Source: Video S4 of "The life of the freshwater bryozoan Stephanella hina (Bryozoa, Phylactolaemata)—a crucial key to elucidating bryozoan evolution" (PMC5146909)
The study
The authors collected colonies of this freshwater bryozoan, mainly from wood in ponds in and near Tsukuba, Japan, and filmed living specimens to document their behaviour and colony morphology.

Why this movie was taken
It records the behaviour of a live zooid given a strong mechanical stimulus. It is a single-panel colour view, filmed with a Nikon J1 camera on a Nikon SMZ 1500 stereomicroscope. There is no stain or fluorescent marker; the colours are those of the specimen. The tentacle crown (lophophore), at the top, is reddish; most of the digestive tract is green to blue. The surrounding outer covering (ectocyst) is transparent and sticky, and can be discerned by particles adhering to it. The dark object at lower left and the round dark and orange-brown bodies near the bottom are not identified for this movie. No clock or scale bar is visible; the frame interval is not stated, and many frames are duplicates.

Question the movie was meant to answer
How does the zooid respond to mechanical stimulation over time, and how do its parts move or change relative to the ectocyst?

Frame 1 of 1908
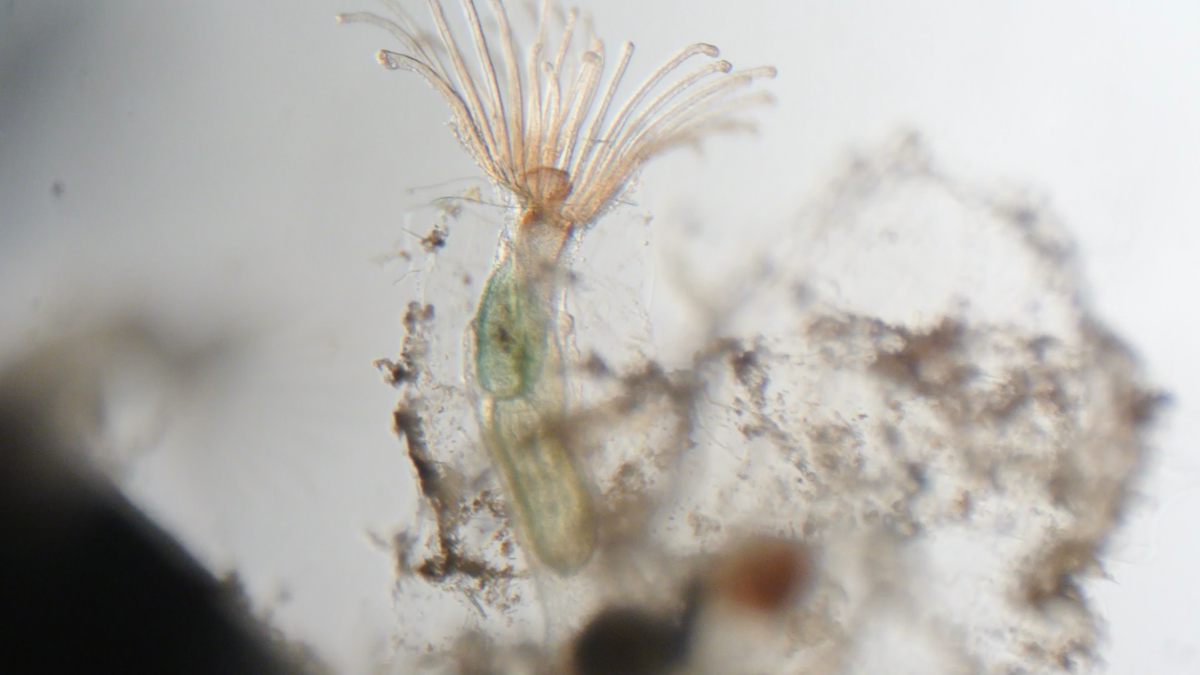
The zooid is extended and apparently in feeding posture, with no response to a stimulus visible yet. Its everted lophophore opens as a fan of separate, slightly curved tentacles. In phylactolaemates, tentacle cilia drive water through this crown and bring food to the mouth, although I cannot resolve beating here. The compact reddish body at the tentacle bases is probably the mouth region with its epistome, the lip over the mouth; in this species, secretory cells give that region its reddish-brown tint (PMC7654017).

Below it hangs the gut, a U-shaped tube in this group. The blue-green, oval part with dark contents lies to one side of a pale tube from the mouth. It is probably the intestine holding waste, since the intestine of this species is a small ellipsoid chamber beside the upper stomach (PMC7654017). The long paler sac reaching down is probably the stomach with its caecum. The gut lies stretched out along the trunk, as expected when the retractor muscles are relaxed. In phylactolaemates, body-wall muscles squeeze the coelomic fluid to push the lophophore out (PMC7317743), while the retractors pull it back quickly, probably under control of the ganglion near the mouth.

Around the trunk, the transparent ectocyst is traced by adhering particles, with a clear gap between it and much of the living body. That makes it a useful reference: the strong mechanical stimulus will test how fast and how far the soft parts withdraw, and whether the ectocyst moves with them or stays behind.

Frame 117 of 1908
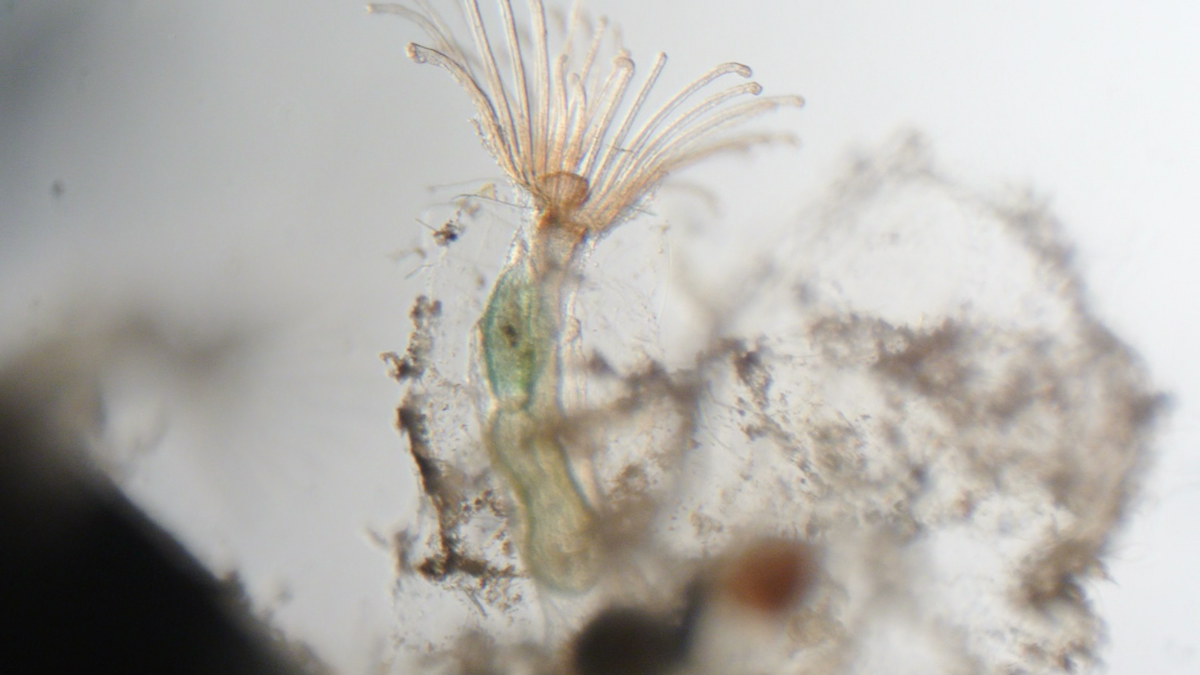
The zooid tolerates the first probe pass without withdrawing. A blurred probe comes in beside the outer tentacle tips about ten frames before the end and is gone again by the last frame, yet the tentacles stay everted and spread and the gut is not pulled down. Whether it touched them cannot be told, but a brief, light or out-of-plane approach is evidently not enough to recruit the retractors.

The other clear activity is in the gut. The stomach keeps a nearly even outline for most of the interval, then its wall pinches in just below the blue-green intestine. By the current frame the waist lies further down and the blind end is rounded and slightly lower. This fits a peristaltic wave running toward the caecum tip, driven by circular muscle, the only muscle described in the gut wall of this species (PMC7654017), and probably mixing food with digestive secretions. The pinch starts before the probe appears, so it looks like ordinary digestion, not a response to touch. The intestine tapers at its lower end as the wave begins.

The crown and trunk lean slightly sideways, mostly before the probe arrives, and particles on the upper ectocyst shift with them while the base stays put, suggesting the covering is pliable there. Whether muscle or water movement causes the lean is unclear.

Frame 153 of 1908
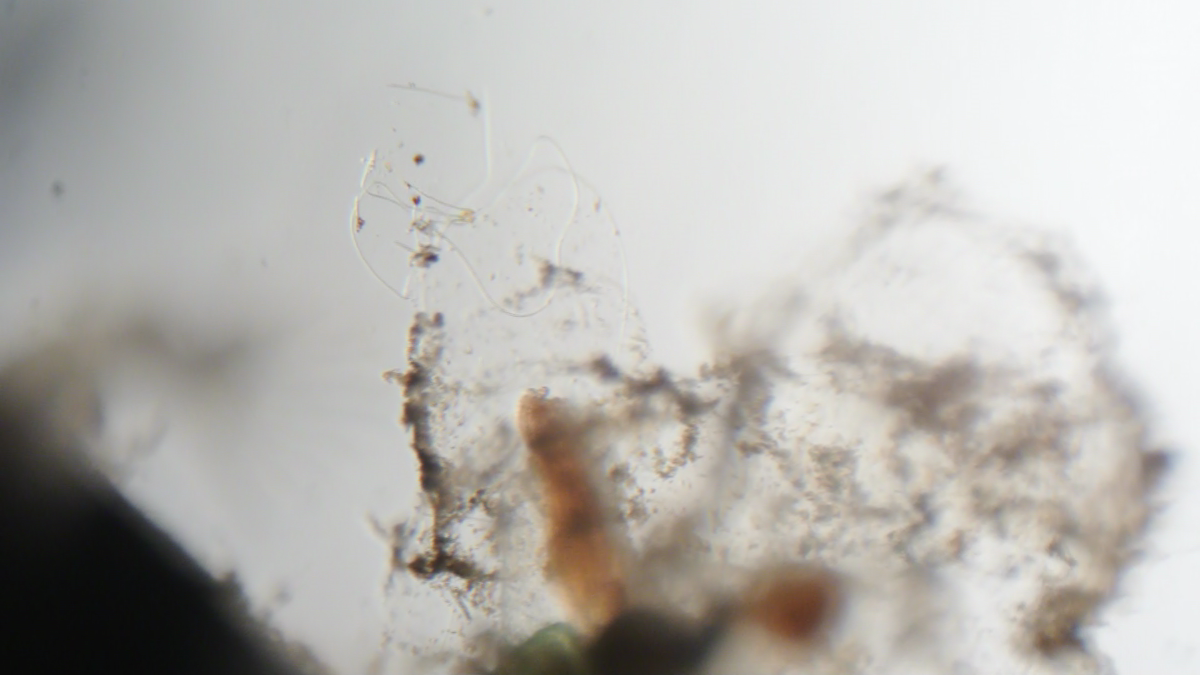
The zooid has now made its escape withdrawal: the whole polypide, crown and gut together, has been pulled into the base of its covering. A second probe approach reaches the neighbouring ectocyst and then the edge of the crown, yet the tentacles stay spread. Only at the third, a fast sweep across the crown, does the zooid retract: it is fully extended in one view and fully withdrawn four frames later. The stimulus probably had to pass a threshold.

The tentacles are folded into a tight bundle, tips outward, where the stomach had been. Their base has dropped by roughly the length of the trunk, and a green piece of gut lies beside the dark body below. Such speed fits contraction of the long retractor muscles, probably triggered through the ganglion, with the tentacle sheath turning inward around the bundle.

The ectocyst stays behind. The sweeping probe bends it sideways, but within another four frames it has sprung back, its lower particles close to their former places and its upper ones surrounding empty space beneath loose, curved threads of unknown origin. The body therefore slides within this covering and is not firmly bound to it there. That fits the known anatomy of this species, whose ectocyst is a secreted tube with little contact with the epidermis, while the retractors originate at the attached base (PMC7654017).

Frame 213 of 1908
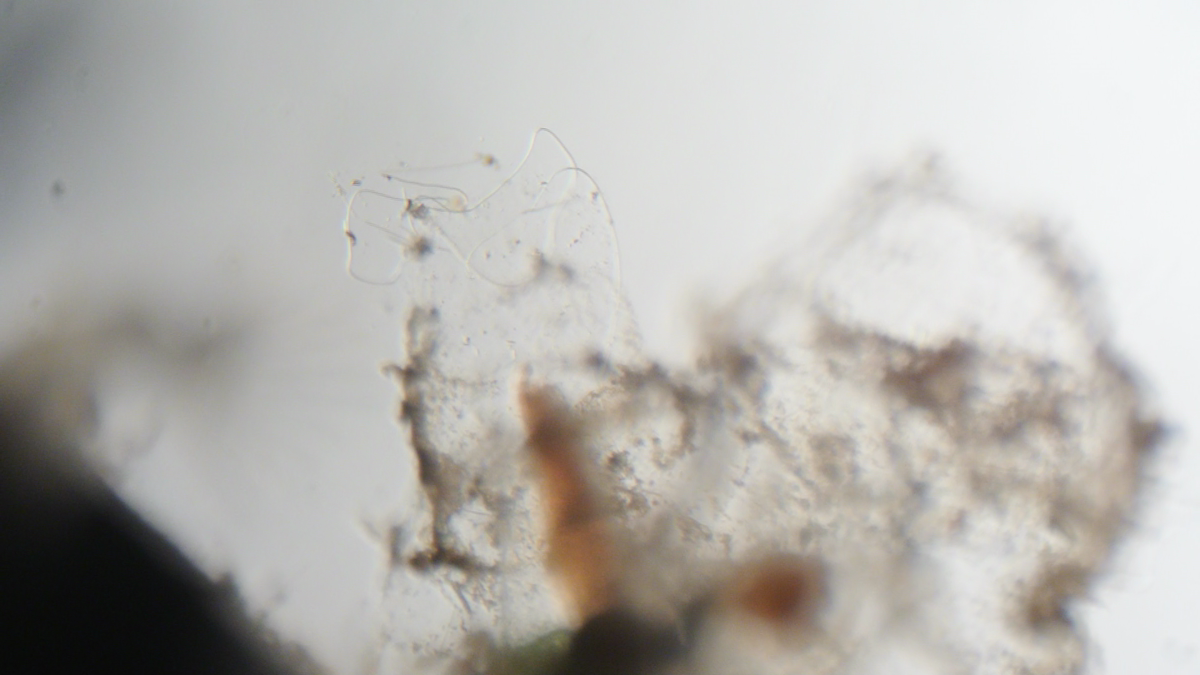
The zooid stays closed deep in its covering, but its polypide probably starts to inch outward almost at once. From about 20 frames after the pull, the bundled tentacle tips rise slowly and steadily against the dark particles that cross the bundle and the particle row just above it, gaining roughly a twentieth of the bundle's length; one slim tip leads the rest. The rise begins before the late focus change and runs through it without a step, so focus alone would not explain it. Either retractor tone is already easing after the fast pull, or the packed body is rebounding elastically. No part of the crown re-everts.

The vacated upper ectocyst sags instead. Its highest threads and particles sink step by step, mostly early in the interval, while the particle-laden lower part keeps its place and shape. This slow, slackening settling fits passive collapse of a soft covering that had been propped up by the extended body, although fading water currents could contribute. Since the threads move with nearby particles, they are probably stuck to the sticky ectocyst or are part of its loose folds.

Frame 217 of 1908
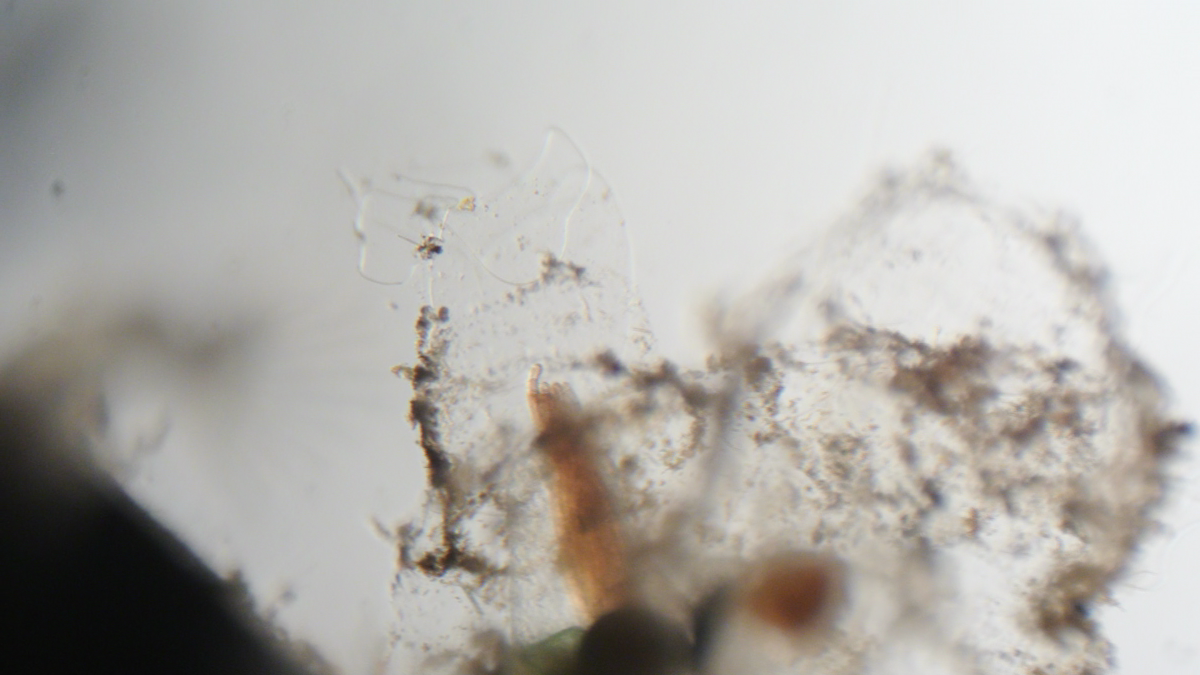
The zooid stays withdrawn with its crown closed. Four frames are too few to show its slow creep, and the whole scene shifts together as the focus changes, so neither the polypide nor its covering has measurably moved.

The sharper view does show how the crown is packed. The tentacles lie nearly parallel with their tips outward, and one slightly hooked tip projects beyond a cluster of blunter ones. The crown has therefore folded lengthwise and kept its orientation, which would let it reopen as soon as it is pushed out. In phylactolaemates, the inverted tentacle sheath encloses such a bundle, but I cannot resolve it here. The projecting tip accounts for part of the bundle's slim outline, with focus adding to it.

Particles on the ectocyst come into focus near the bundle's depth while the upper threads blur. This suggests that the vacated covering still has depth, as a loose sleeve rather than a flattened sheet.

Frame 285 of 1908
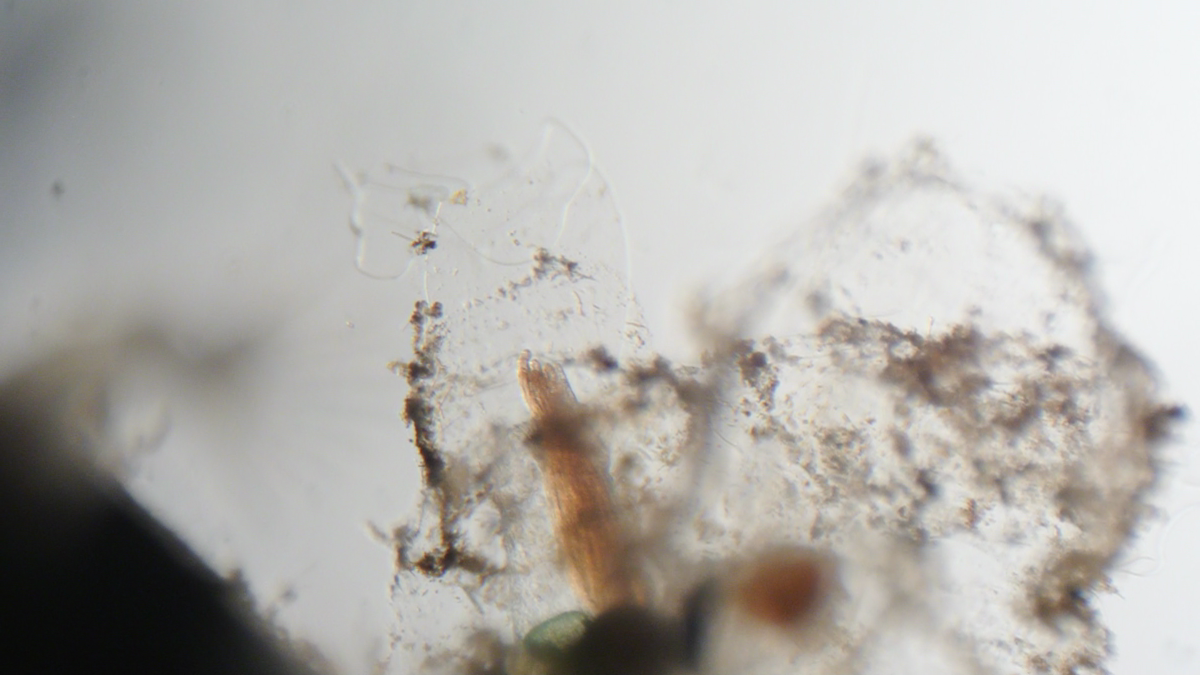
The polypide keeps creeping back outward, though it is still withdrawn and its crown is closed. After allowing for a small drift and tilt of the whole scene, the tentacle tips gain about a tenth of the bundle's length on the particles stuck to the neighbouring ectocyst and reach the level of the row that lay just above them. The green gut piece also rises and shows more of itself beside the dark body below. Crown and gut shift the same way, evenly and without pauses, which focus alone would not produce.

The movement is tiny and slow compared with the four-frame withdrawal. That asymmetry fits the usual phylactolaemate mechanism: retractors pull the body in quickly, while extension needs them to relax and body-wall muscles to raise the coelomic pressure behind the polypide (PMC7317743). Since the rise began so soon after the pull, there is little sign of a fixed hold. Slow elastic rebound could contribute.

The tentacles stay parallel and unspread, so feeding has not resumed. The vacated upper ectocyst keeps its threads and particles in nearly the same arrangement, suggesting that its sagging has largely finished and that the polypide is moving within it.

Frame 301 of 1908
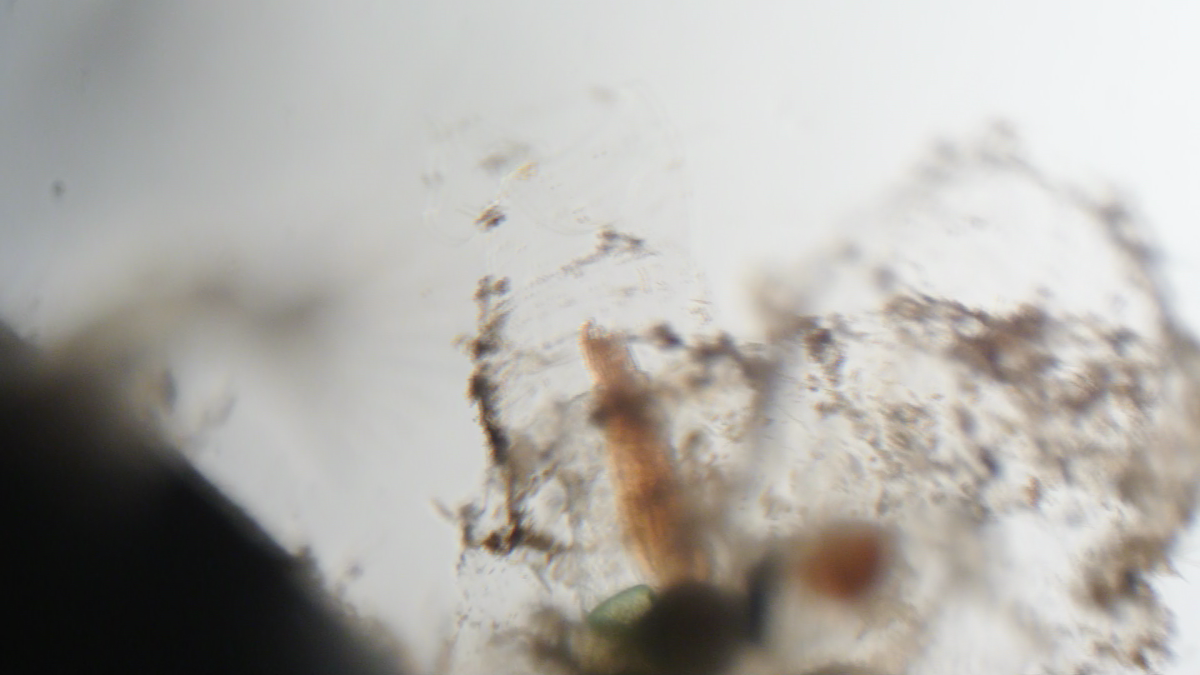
The zooid remains withdrawn, and being moved does not drive it deeper. The tentacle bundle, the green piece of gut, the ectocyst particles and even the dark object beside the colony are all displaced together, so the specimen was moved as a whole. Against the neighbouring particles the tentacle tips still gain a few percent of the bundle's length. Blur and slight tilt make that gain uncertain on its own, but its direction and size match the slow rise already under way, so the polypide probably keeps creeping outward.

The tentacles are still parallel and closed. The displacement does not visibly change how the crown sits in its covering, and no further withdrawal follows. Either this jolt is too weak to excite the retractors, or the polypide has not yet regained enough length for a twitch to show. The vacated ectocyst also keeps its form, with its particles in the same arrangement.

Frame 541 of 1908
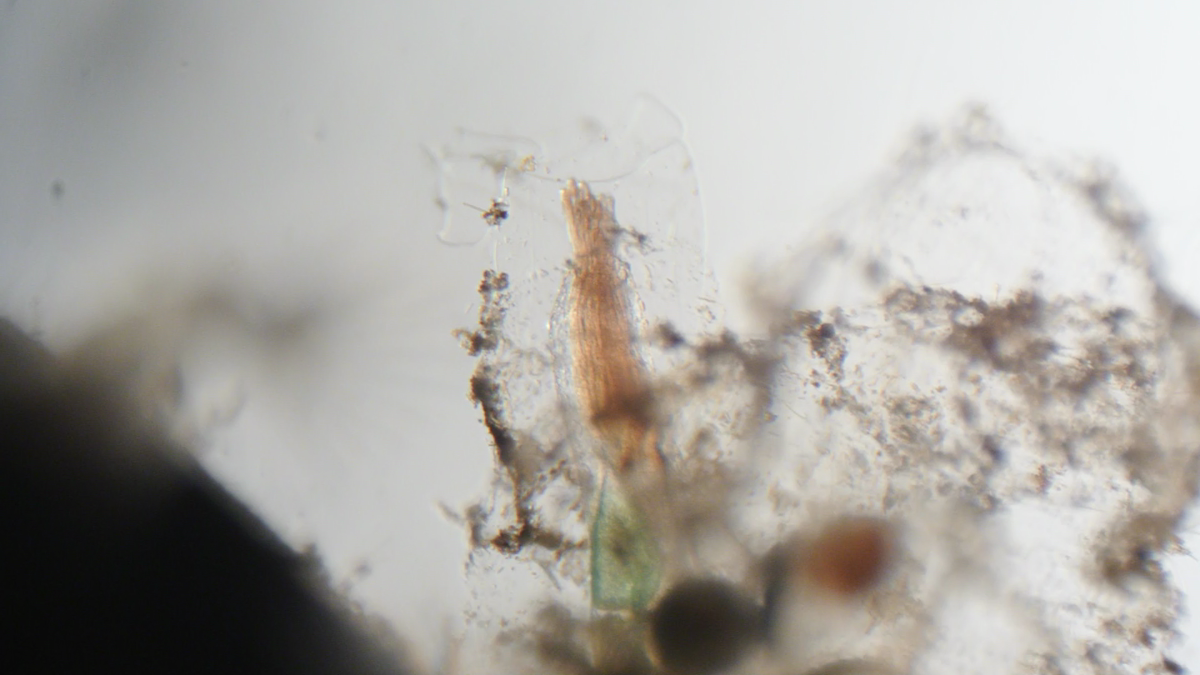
The polypide is now plainly re-extending, its slow creep having gathered pace. Its closed crown climbs by more than half the bundle's length, faster in the first half of the interval and then more slowly. A dark band of particles that crossed the bundle near its tip now lies near its base, so the crown is sliding past a covering that stays put. The particles along the ectocyst hardly move.

This slow rise fits relaxing retractors, with body-wall muscles pushing coelomic fluid against the polypide. A thin, clear layer flanking the tentacles may be the tentacle sheath or body wall.

The crown base emerges with a curved, darker structure, probably the mouth region. The green gut piece follows, lengthening from a rounded cap into a tapered wedge with dark contents. This strengthens the reading of it as intestine, tapering toward the anus.

The tentacles remain closed, so extension precedes spreading and feeding has not resumed.

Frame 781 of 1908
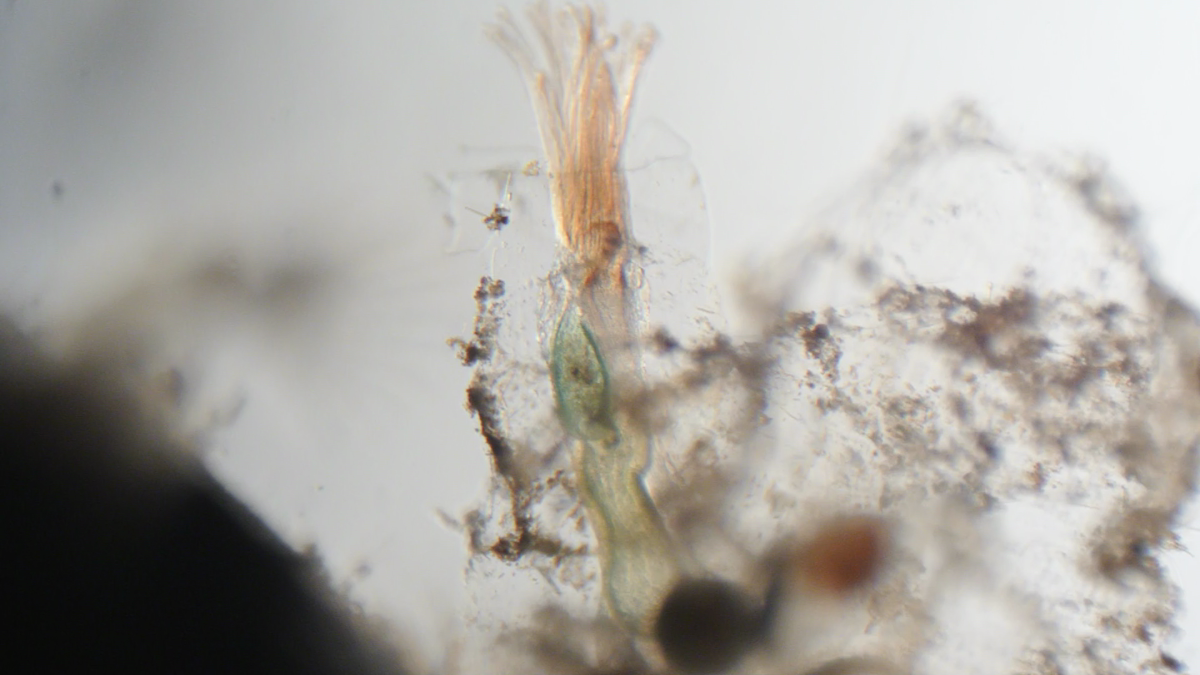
The zooid is now pushing its polypide out beyond the old upper ectocyst, and the crown is starting to open. The rise gathers pace over the interval, so the slowing I noted earlier was temporary. This fits retractors letting go further while coelomic pressure drives the body outward, although neither can be seen directly.

The tentacle tips begin to splay about halfway through, as they approach and pass the loose upper threads, and spread more as they climb. Opening therefore overlaps with extension instead of waiting for it to finish. The covering may have helped hold the bundle closed, but active tentacle muscles could equally time the opening. The particles beside the trunk hardly move.

The gut follows the crown up. The green part, pointed toward the crown base and carrying dark contents, lies beside a pale tube running down from the mouth region, strengthening the intestine and oesophagus readings. The paler stomach emerges below, with a wavy, pinched outline by the end, either from renewed peristalsis or from folds not yet stretched out.

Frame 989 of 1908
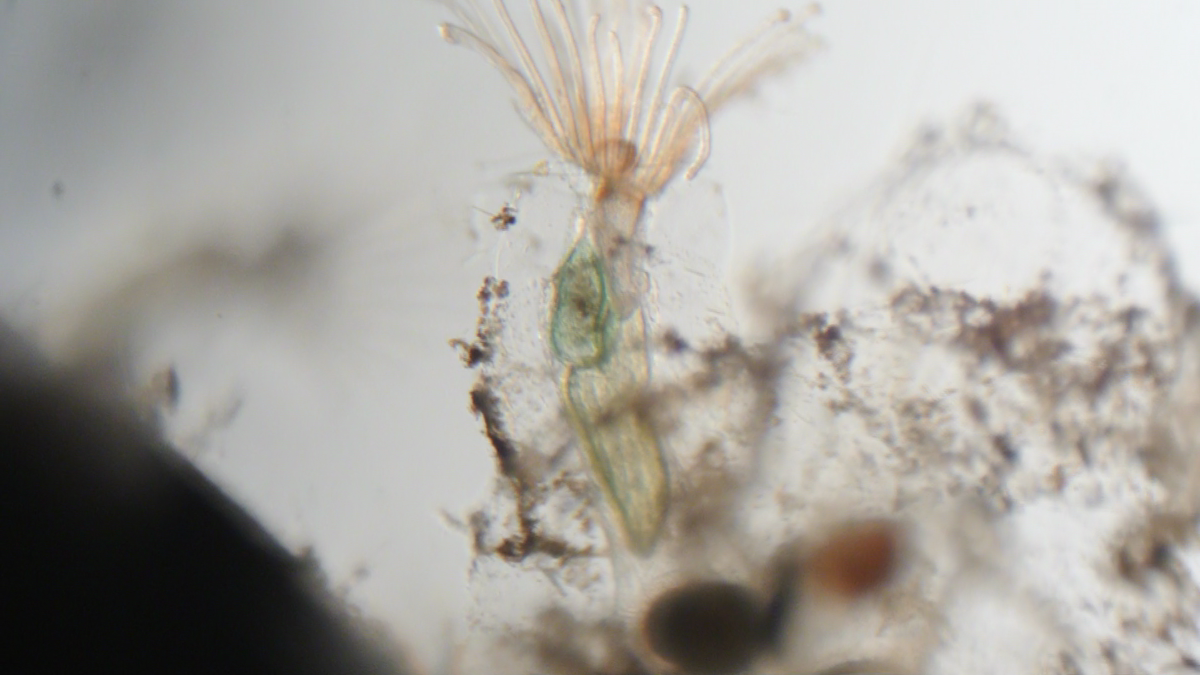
The zooid has largely recovered its feeding posture, with the crown outside the covering and open. Extension and spreading proceed together at first: the crown base climbs to the upper ectocyst while the tentacles separate into a fan. The rise then levels off in the second half, suggesting a balance between coelomic pressure and remaining retractor tension. Recovery takes hundreds of frames, against about four for withdrawal. One outer tentacle bends strongly outward and stays curled, so tentacles can flex individually, probably by the lengthwise muscle bands that each tentacle has in this species (PMC7654017); whether feeding has resumed cannot be resolved.

The gut has been hauled clear of the dark body, exposing the stomach's blind end. As the stomach straightens, its wavy outline smooths, so some of that was probably slack. Afterward its tip broadens and shortens, then narrows again, with a waist below the green part, which fits renewed peristalsis. The green part becomes broader, perhaps through filling or rotation. Particles beside the trunk keep their arrangement, so the body has again slid through a largely stationary ectocyst.

